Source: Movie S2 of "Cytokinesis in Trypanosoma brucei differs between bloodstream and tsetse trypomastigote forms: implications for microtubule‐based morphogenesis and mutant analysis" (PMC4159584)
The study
The authors compare cell shape changes and cell division in two proliferating forms of the parasite, the procyclic (tsetse midgut) form and the mammalian bloodstream form, using electron microscopy, fluorescent markers of microtubules and video microscopy of living cells.

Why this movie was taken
It is part of the live imaging of cells late in division. It shows living, motile trypanosomes in one panel by DIC (differential interference contrast), so grey levels show relief and no fluorescent marker is used. No genetic change or drug treatment is stated for this movie. Which form is filmed is not stated; bloodstream is likely from the order of the movies, but unsure. A heated stage kept procyclic cells at 28°C and bloodstream cells at 37°C. Frame interval, total duration and scale are not given, and no clock is printed.

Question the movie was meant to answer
How are the two daughter cells arranged relative to each other late in division, and does their contact change as they move?

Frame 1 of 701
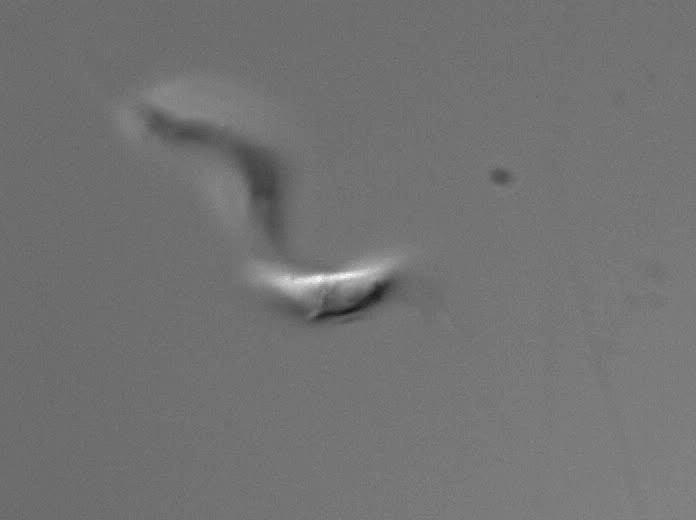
Trypanosoma brucei is a single-celled parasite whose spindle shape is held by a corset of microtubules beneath the plasma membrane. One flagellum, emerging near the posterior end, is attached along most of the body, and its beat bends and twists the whole cell as it swims. Before dividing, the cell builds a second flagellum alongside the old one. In earlier work, the cleavage furrow was shown to pass lengthwise from the anterior end toward the posterior, between the two flagella, so each daughter inherits one. The corset is not taken apart, so it must be remodelled to shape two new ends, and late daughters stay joined for a time by a narrow connection near their posteriors. The movie asks how such daughters lie relative to each other and whether beating changes their contact.

Here, two elongated bodies already diverge for most of their length and meet at a sharp angle, as expected of daughters late in cleavage. One is curved and partly in focus; its partner is sinuous and blurred, so it lies at a different depth. They are probably still joined where they meet, but this frame cannot distinguish a bridge from overlap, nor securely identify the posterior ends or the old-flagellum daughter. If they are tethered, they should keep meeting there as they move.

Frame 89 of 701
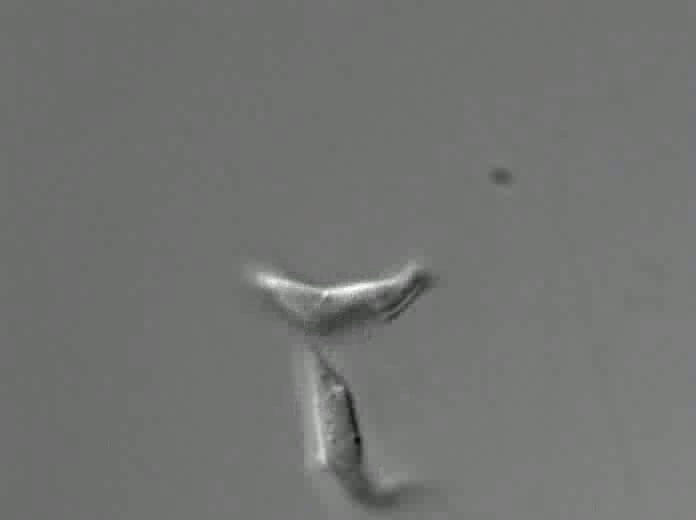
The daughters are still joined: just after the start, the partner's tapered end draws out into a fine thread that reaches the sister's flank while its body swings above it. Work on procyclic cells describes such a late stage, the old-flagellum daughter's posterior tip tied by a thin thread of cytoplasm to the posterior part of the new-flagellum daughter (PMC9117871). That makes the pivoting end posterior, and perhaps the partner the old-flagellum daughter, though no marker shows it. The partner's far end bears a filament, probably the flagellar tip. It soon whips across the sister and goes on coiling and straightening on her other side, still hinged at the same place.

The contact lies along the sister's flank, short of her still end, so this is tip to side rather than tip to tip. Her moving end is probably anterior. A small peak on her flank gives rise to a thin line running toward that end, so it is probably where her flagellum leaves its pocket. The thread met her opposite edge, which argues that the peak is not the bridge. Tip and flank touch after the crossing, then a gap opens and narrows. No thread shows in that gap, but image compression has smoothed such faint detail, so its absence proves little.

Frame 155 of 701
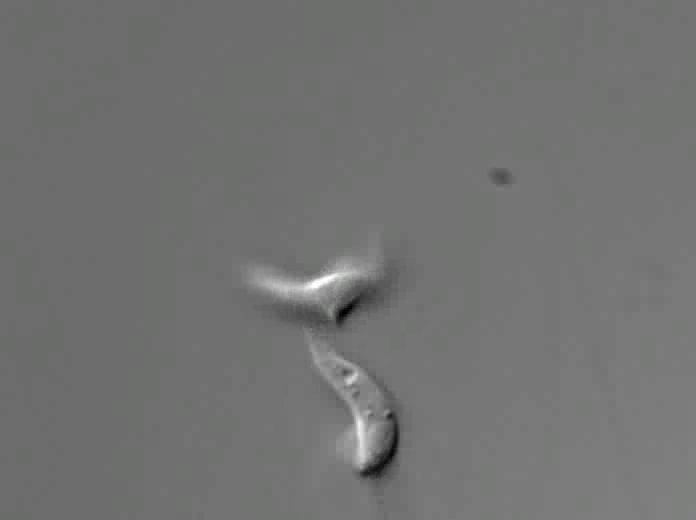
The partner's flagellum keeps beating against a held posterior tip, and the cell still does not swim away. Its anterior half coils, stretches out and coils again, and the body rolls, so granules come into view and vanish. The tip meanwhile only wobbles beside the same part of the sister's flank, meeting it several times and parting again. A cell free at both ends should have been carried off by this beating, so the thread seen earlier probably persists, too faint or out of focus to show in the gaps. A tip stuck to the glass could look similar.

The sister is motile too: one end tapers, sweeps and tilts out of focus, and repeatedly extends a fine filament, probably her flagellar tip, while the other end stays almost still. This supports the moving end as her anterior, placing the contact toward her posterior half. The daughters are thus probably joined posterior tip to posterior flank, by a link flexible enough to let each beat independently.

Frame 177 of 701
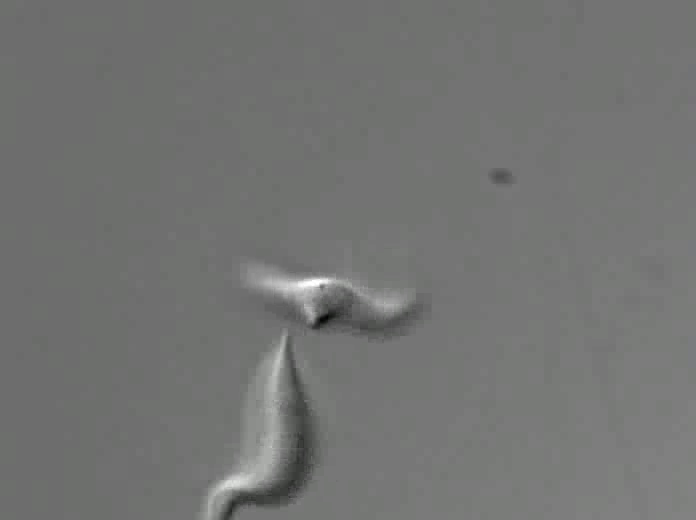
The partner's beat now throws its whole body across the axis of its held tip. After bending and stretching on one side, it swings quickly to the other, with its free anterior part curling over, then extends into a narrow, curved end. The granules vanish as it rolls and shifts through focus. The posterior tip moves only slightly, toward the sister's still end, and remains close to the same flank, so the restraint behaves like a hinge with a little slack.

The sister's presumed anterior keeps sweeping while its opposite end barely moves. The small peak on her flank comes and goes as she rolls, sometimes with a short line running forward from it, as expected if her flagellum leaves its pocket there. The change is therefore probably rotation of a fixed feature rather than outgrowth, or a site pulled out by the bridge. The partner's swing does not visibly drag the sister, so a slack bridge and separate attachment to the glass both remain possible; no thread is resolved here, and separation cannot be called.

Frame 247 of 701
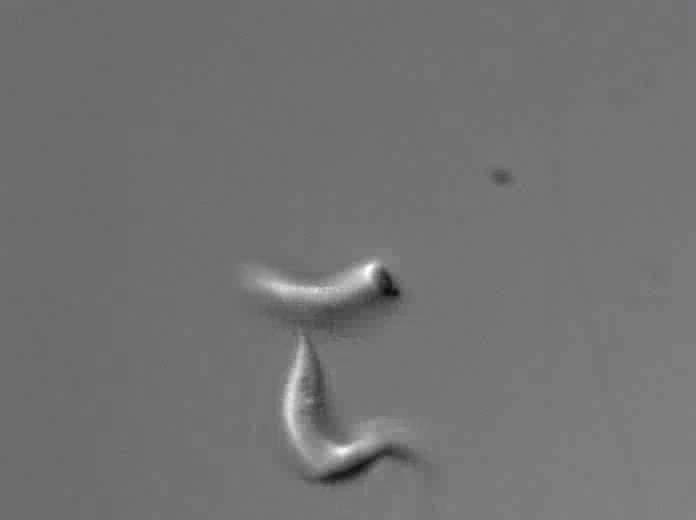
The partner briefly leaves the focal plane along its whole length, posterior tip included, then returns to the same part of the sister's flank. Because the sister's flank stays sharp meanwhile, the partner itself probably tilted or lifted. A tip glued to the glass should have kept its depth, so this return favours a flexible bridge between the daughters. As it tilts, its tip narrows to a faint dark line that reaches her flank, which may be the thread, though blur makes this uncertain. Tip and flank are almost in contact when the partner refocuses, before a small gap shows again.

The partner coils its anterior into a tight loop more than once, swings it from side to side and ends in an S-shaped bend, its granules appearing and fading as it rolls.

The sister again extends a thin filament from her sweeping end. Her flank peak broadens into a flat face, sharpens, then is lost as the body curves smoothly and her anterior turns through focus. This reversibility fits a flagellar exit point turning in and out of view on a rolling body better than new outgrowth.

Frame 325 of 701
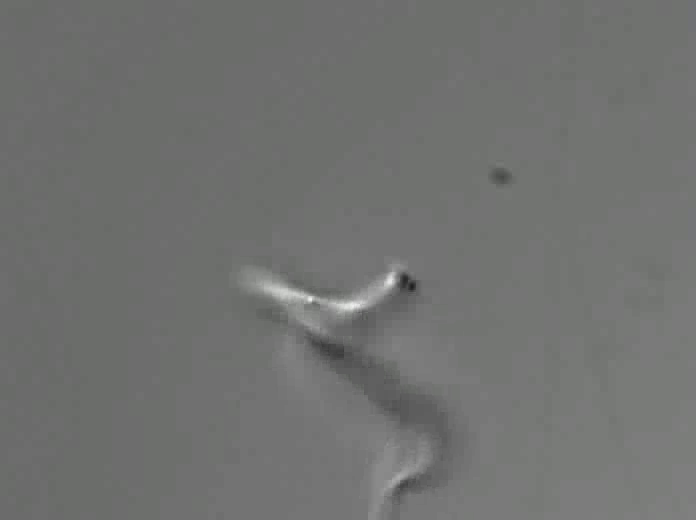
The daughters' contact opens and closes again as both beat, so the link seems to have slack yet still keeps them together. The partner's posterior tip first meets the small peak on the sister's flank, then slips toward the sister's still end, leaving a clear gap, and soon returns until tip and peak face each other again almost in contact. The peak is sharp both with the tip against it and with the tip away, so bridge tension does not make it; it is more likely the place where her flagellum emerges, with the bridge attached close by.

The partner meanwhile lashes its anterior part from side to side and rolls, then blurs along most of its length as it tilts out of focus, its posterior end merging with the sister's lower flank. The sister again extends a thin anterior filament, then bends into a smooth curve. The gap could suggest separation, but two free, beating cells should have drifted apart. No thread is resolved here, so abscission cannot be called.

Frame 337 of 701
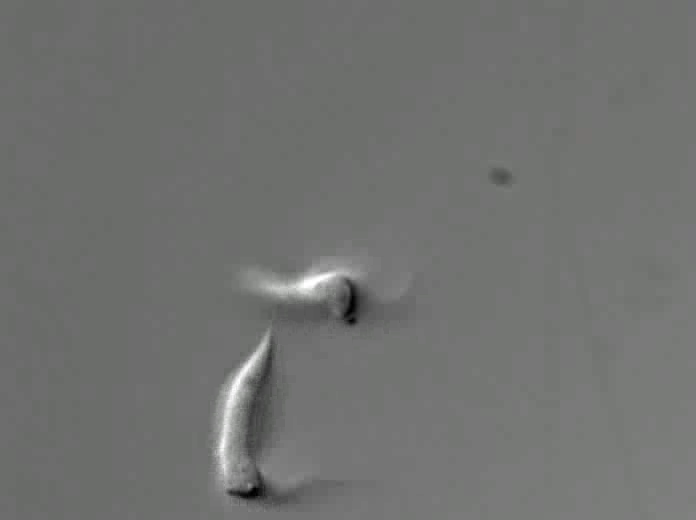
The partner swings about its posterior end, from pointing past the sister's anterior to pointing back past her still end, and regains focus while its tip shifts toward that still end. It stays on the same flank throughout. A small rounded structure near its tip comes briefly into view, possibly the flagellar pocket or a vacuole; a pocket would fit the posterior assignment. The anterior part curls into a thin hook, then foreshortens, as bending waves roll and tilt the body.

A visible gap now separates the sharp tip from the sister's flank. Her peak is seen only early and is then lost as she bends and turns her anterior toward the viewer, which fits rolling and says little about the bridge. A faint extension of the tip late on could be the start of a thread, but it is not resolved across the gap. The sister bends without following the partner. Separation is possible, but the tip is still near, and a slack bridge would allow the same gap.

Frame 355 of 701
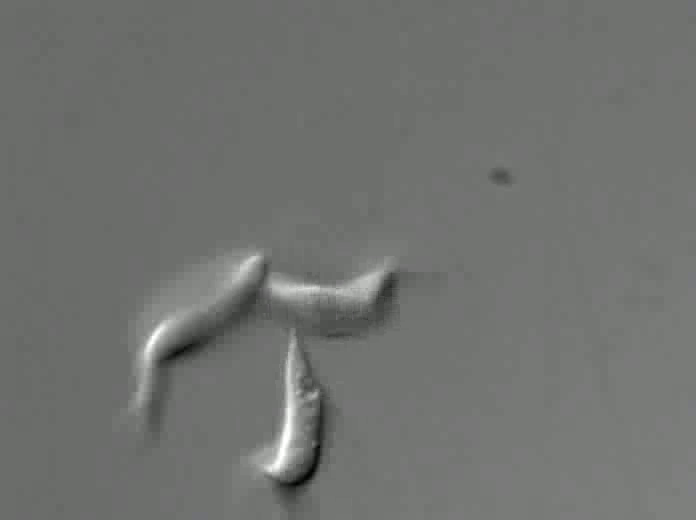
The daughters stay paired while a third trypanosome swims through, giving a useful comparison of free and restrained motion. The newcomer enters far from the pair and soon lies beside the sister's still end, its tapered end ahead as expected for anterior-first swimming, having covered nearly two of its own lengths between consecutive sampled images. It is probably passing by, and nothing shows that it binds or belongs to this division.

Over the same interval the partner stretches into a long, thin anterior, blurs along most of its body and curls again, yet its posterior tip stays sharp and drifts only slightly back along the sister's flank. That contrast strengthens restraint over recent separation, although sticking to the glass could also hold a tip. The rounded structure near the tip reappears, still consistent with a flagellar pocket or vacuole.

The sister's peak also returns, then disappears and reappears as the cell bends, as expected of a fixed surface feature on a rolling body. The gap narrows but no thread is resolved.

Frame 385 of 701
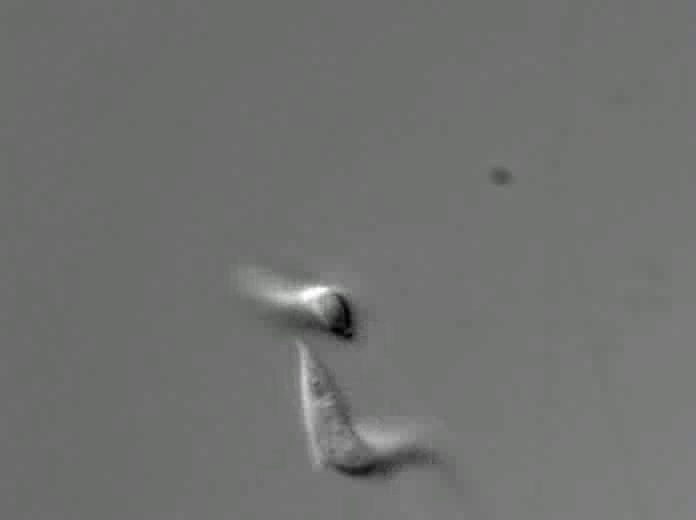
The third trypanosome leaves almost at once while the pair stays put, confirming it as a passer-by and showing what an unrestrained cell does here. The partner beats just as hard: its anterior part curls, stretches and swings from side to side, with a thin, blurred flagellar end at times. Yet its posterior tip only wobbles beside the sister's flank, so the force still turns the body about a restrained end.

The sister's peak returns sharply, lying a little toward her anterior from the partner's tip, before it smooths away. At its sharpest, a thin line runs from her peak region toward her anterior, as an attached flagellum would. If so, the bridge inserts close to her flagellar exit, slightly posterior to it, although no thread is resolved and sticking to the glass could also hold the tip. The sister then stretches her anterior out and abruptly foreshortens as that half turns toward or away from the viewer, without visibly dragging the partner, so any bridge must be slack.

The rounded structure keeps reappearing near the partner's tip, so it is a lasting feature, still either flagellar pocket or vacuole.

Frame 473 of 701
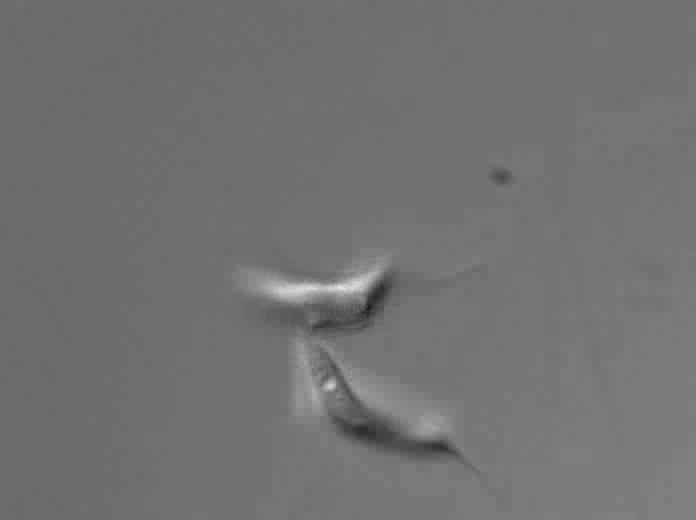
Each daughter now shows a flagellum of its own at the same moment, as expected when cleavage has left one on each side. The sister straightens her anterior, curls it up and stretches it again, ending in a long, fine filament. The partner swings its body away from the shared axis and also extends a thin, tapered tip. Both filaments, probably the flagellar tips, lie at the ends away from the contact, supporting the anterior assignments of both cells.

The contact survives this beating. The partner's posterior blurs and sharpens as it rolls and tilts, but its tip keeps returning to the same stretch of flank. Several times it draws out into a slender point that meets the sister just beside her peak with no visible gap, as a short bridge pulled straight would. This favours a flexible bridge over glass holding the tip, though such a point could also be the bare posterior tip overlapping her. A thin line leads forward from the peak along her flank, so the peak is probably her flagellar exit and the bridge lies close to it. The sister's opposite end stays blurred and nearly motionless, so it may be what anchors the pair.

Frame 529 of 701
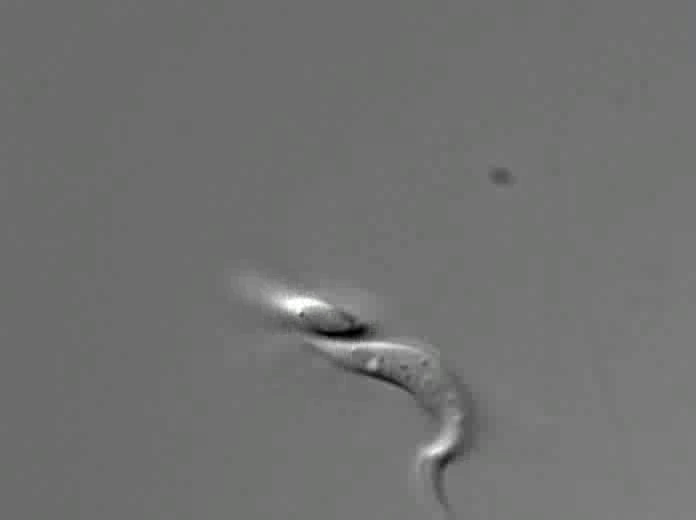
The partner hinges through a wide arc without leaving, from roughly perpendicular to nearly parallel with its sister. Its tip first meets the sister's peak, then slips toward the sister's still end and opens a clear gap, while its body swings and stiffens into a short, straight shape, probably partly foreshortened. It then swings back, bringing its posterior against the peak before lying along the flank, where its granules and the bright rounded structure come into focus.

The peak shows as a small, distinct knob while the tip is still some distance off, and later as a sharp point close to the partner's posterior. It is thus a lasting feature that rolling hides and reveals, as expected of the flagellum's exit point. The bridge probably inserts near it, since the tip keeps coming back there.

The sister's anterior extends its filament, then foreshortens out of view. Repeated return after a gap favours a slack tether, but no thread is resolved and the apparent final contact could be overlap.

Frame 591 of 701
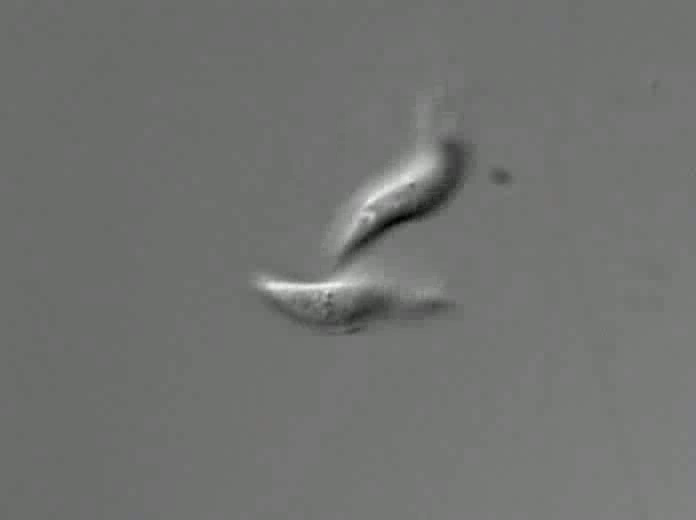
The partner is carried around the sister's posterior end, so the restraint lets it change place as well as pivot. Its tip first withdraws from the flank, leaving a clear gap with only a faint extension fading into it, while the sister's anterior loops round beside it. Its beat then stretches the body straight away from the sister, and the two cells line up end to end, posterior tip to posterior tip, with their anteriors facing opposite ways. They hold this apparent contact through many beats, with small gaps, while the partner swings about the joint. A wider gap opens, the tip touches her posterior end once more, and the partner then swings across to lie beside the sister's other edge.

A tip glued to the glass could not make this journey, so that alternative is now much weaker. Hinging at the sister's posterior end shows that the tip-to-flank arrangement is not fixed: a long, slack bridge could allow both, perhaps rooted near her posterior. Still, no thread crosses the gaps, and abscission followed by re-contact remains possible. Her peak stays on the edge facing away, with a thin line leading forward from it, well apart from the contact, so it is probably her flagellar exit and not the bridge.

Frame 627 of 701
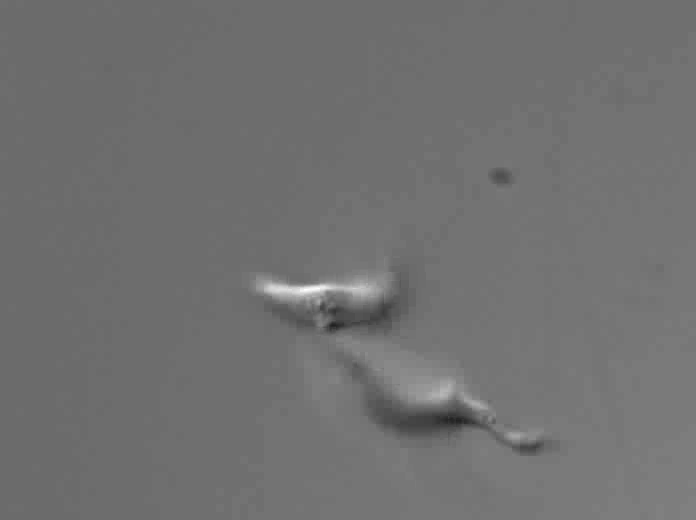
The partner returns to the flank where the contact lay for most of the movie, as expected of a cell on a slack tether. It first swings quickly back across the sister, putting its tapered posterior beside the flank's peak. Its tip then pulls away, leaving a clear gap, but draws back until tip and peak almost touch before blurring slightly apart again. Finding this site again after the end-to-end detour makes chance re-contact less likely, although no thread is resolved.

The partner's anterior meanwhile stretches and hooks while its body rolls out of focus, so its flagellum still drives strongly against the restraint. The sister's anterior extends and curls independently, and her posterior end stays put. Her peak sharpens beside a cluster of granules even when the tip is away, which fits a fixed landmark such as the flagellar exit. The tip's repeated visits there suggest that the bridge is rooted nearby or is long enough to reach it.

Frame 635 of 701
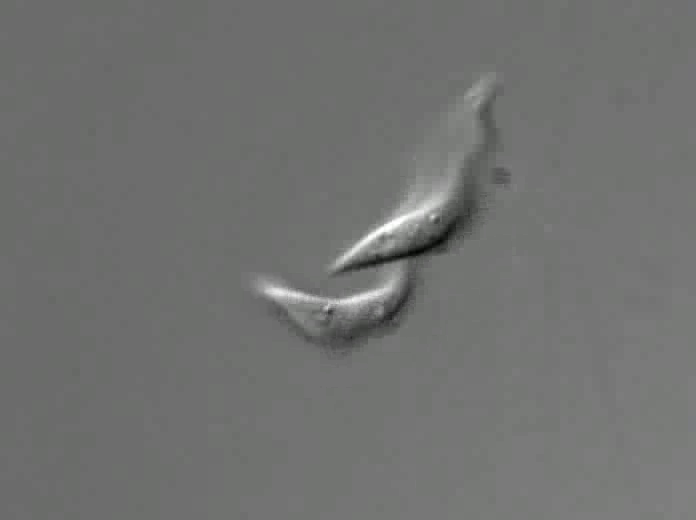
The partner crosses its sister again, much faster than on its earlier detour, and the restraint still holds its posterior end close. Its tip first draws in until it nearly touches the sister's peak. The body then sweeps across, briefly overlapping her almost in line, and emerges blurred on her other side with its anterior hooked. As it rolls back into focus, its sharp posterior lies beside her concave flank with a clear gap. The overlap mid-swing is projection, so it is not evidence of fusion or a new contact.

The sister's anterior bends down as the partner passes, then curls up beneath it, while her posterior end stays put. Her peak is lost and her granules shift, so she probably rolled too, perhaps carrying the attachment partway round. A slack bridge allows this crossing, but no thread spans the gap and abscission cannot be excluded.

The partner's clearest rounded body now lies well forward of its tip; if it is the one seen earlier, the flagellar-pocket reading weakens.

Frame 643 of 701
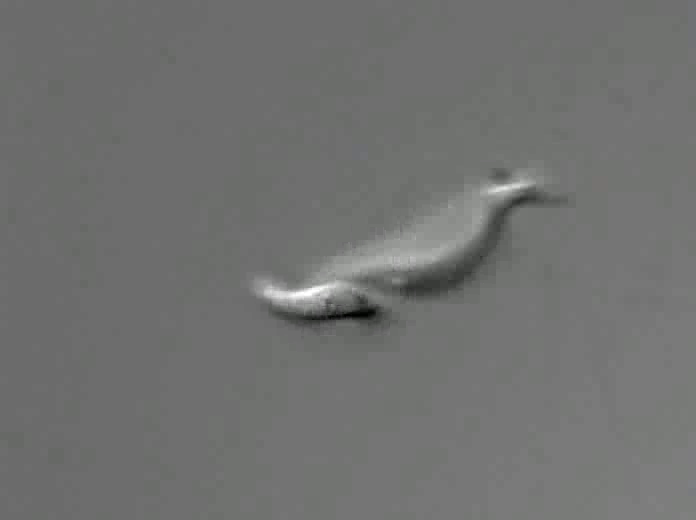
The restraint draws the partner's posterior back to its sister, closing the gap that had just opened beside her concave flank. The partner's tip blurs as the cell rolls and tilts, then sharpens almost against her flank, which now bulges toward it. The partner ends out of focus and nearly parallel to her, overlapping her edge. Its anterior meanwhile straightens from a hook into a long, thin extension pointing away, so beating still fails to carry it off. This again favours a slack tether, although the final contact could be overlap at different depths and no thread is resolved.

The sister's upturned anterior swings down and foreshortens, probably turning along the viewing axis, while her posterior end stays put. The peak shows briefly as a bead on her lower edge, with a thin line running forward from it as a flagellum would, while the partner's tip lies against her opposite edge. Peak and contact are thus different places on her body. Her flank's switch from concave to bulging within one body movement fits a bending, rolling corset rather than remodelling.

The partner's bright body now appears nearer its tip than before, so it may not be one structure, and the flagellar-pocket question stays open.

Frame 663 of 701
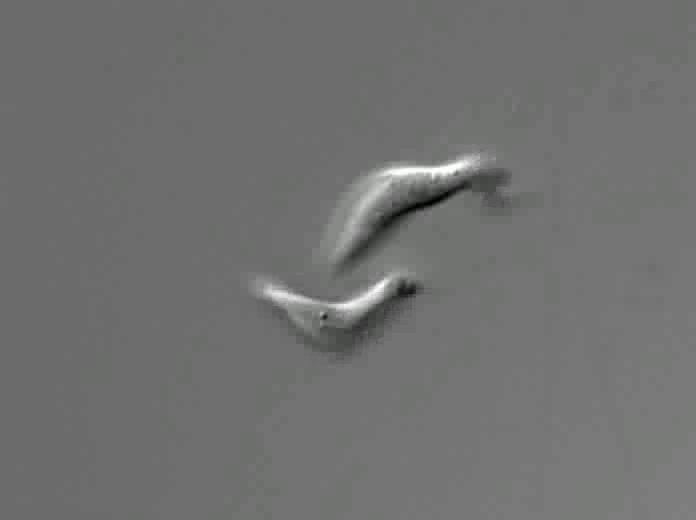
The partner's beat swings it across the sister and back, so the restraint, if it still exists, allows considerable slide. Its body first stretches out nearly parallel to her bulging flank, then arches out of focus. For a moment it lies blurred on her other side, her body passing sharp across its posterior, and then it is back with a sharp posterior pointing toward her still end. No thread is visible from that well-focused tip. The cell then pulls back, leaving an open gap above her now-concave flank. A short, tight bridge fits this poorly. A long, slack or out-of-focus one remains possible, and the return from a double crossing suits it, but recent abscission becomes more plausible. The partner has yet to swim away.

The sister curls her anterior upward until it overlaps the partner's side, then the two come apart cleanly, so this was a passing crossing or touch rather than a new attachment. Her peak shows early on her lower edge, then disappears as one or two granules become distinct, which suggests she rolled and may have carried any attachment site out of view. Her posterior end again hardly moves.

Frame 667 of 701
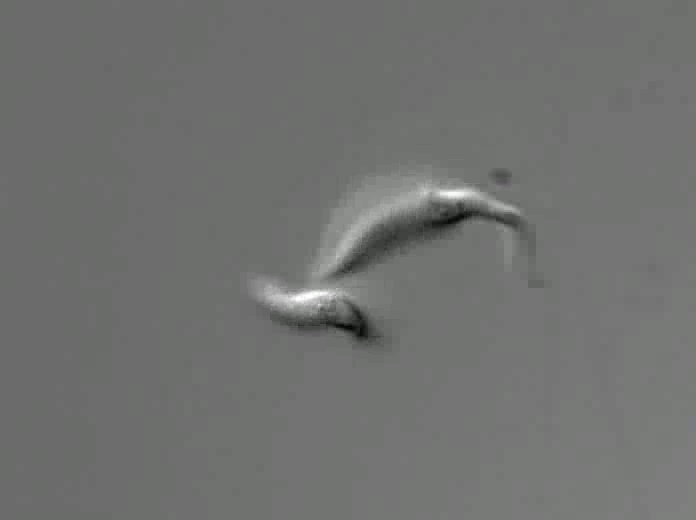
The gap closes again, but mostly because the sister moves: her flank changes from concave to gently bulging and rises toward the partner's posterior tip, which itself shifts little. The closing is therefore weak evidence that a tether pulled the partner in. A faint smear joins tip and flank as the partner blurs, and a pale patch remains there afterward. It could be an out-of-focus bridge, but the blurred edges of two cells at different depths would look much the same.

The partner rolls back into focus from the middle forward, then stretches its anterior into a thin extension that hooks over at the end. It is beating hard yet still does not leave, so my leaning toward abscission in the last note should be softened, though not dropped.

The sister's anterior drops from its upward curl, lies briefly out of focus as a faint crescent, then foreshortens into a short downturned end. Her posterior stays put, so she is bending and rolling about it.

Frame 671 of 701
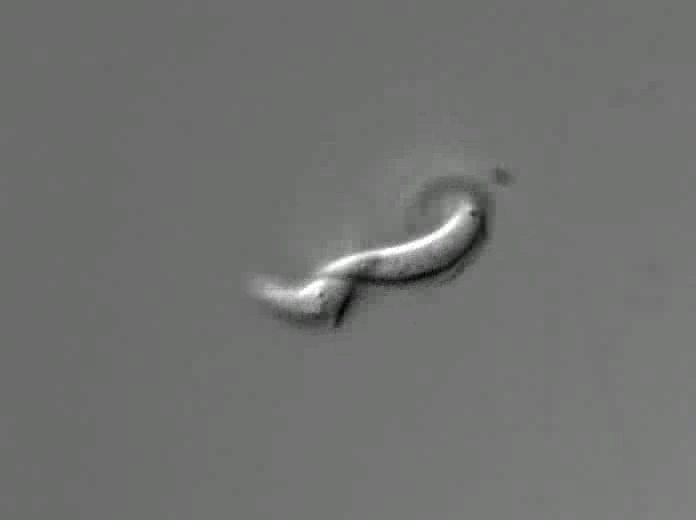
The daughters come back into close apposition, with the partner's flagellar beat again turning its body about a nearly stationary posterior tip. A narrow gap first opens while the partner is out of focus, mainly because the sister's flank turns concave beneath the tip. The partner then rolls into focus and swings down into an S-bend, and its tapered posterior lies against the sister's raised, peaked flank. Both surfaces are now fairly sharp, so they probably lie at similar depths and this contact is more convincing than the previous blurred overlap. A clear edge still separates the bodies, and no thread was resolved across the gap. The tip's steadiness favours a slack tether and further weakens the case for abscission, without excluding a touch between separated cells.

The partner's anterior curls out of focus. The sister's anterior swings upward, foreshortened, then folds sharply down while her posterior stays put, so her own bending helps open and close the contact.

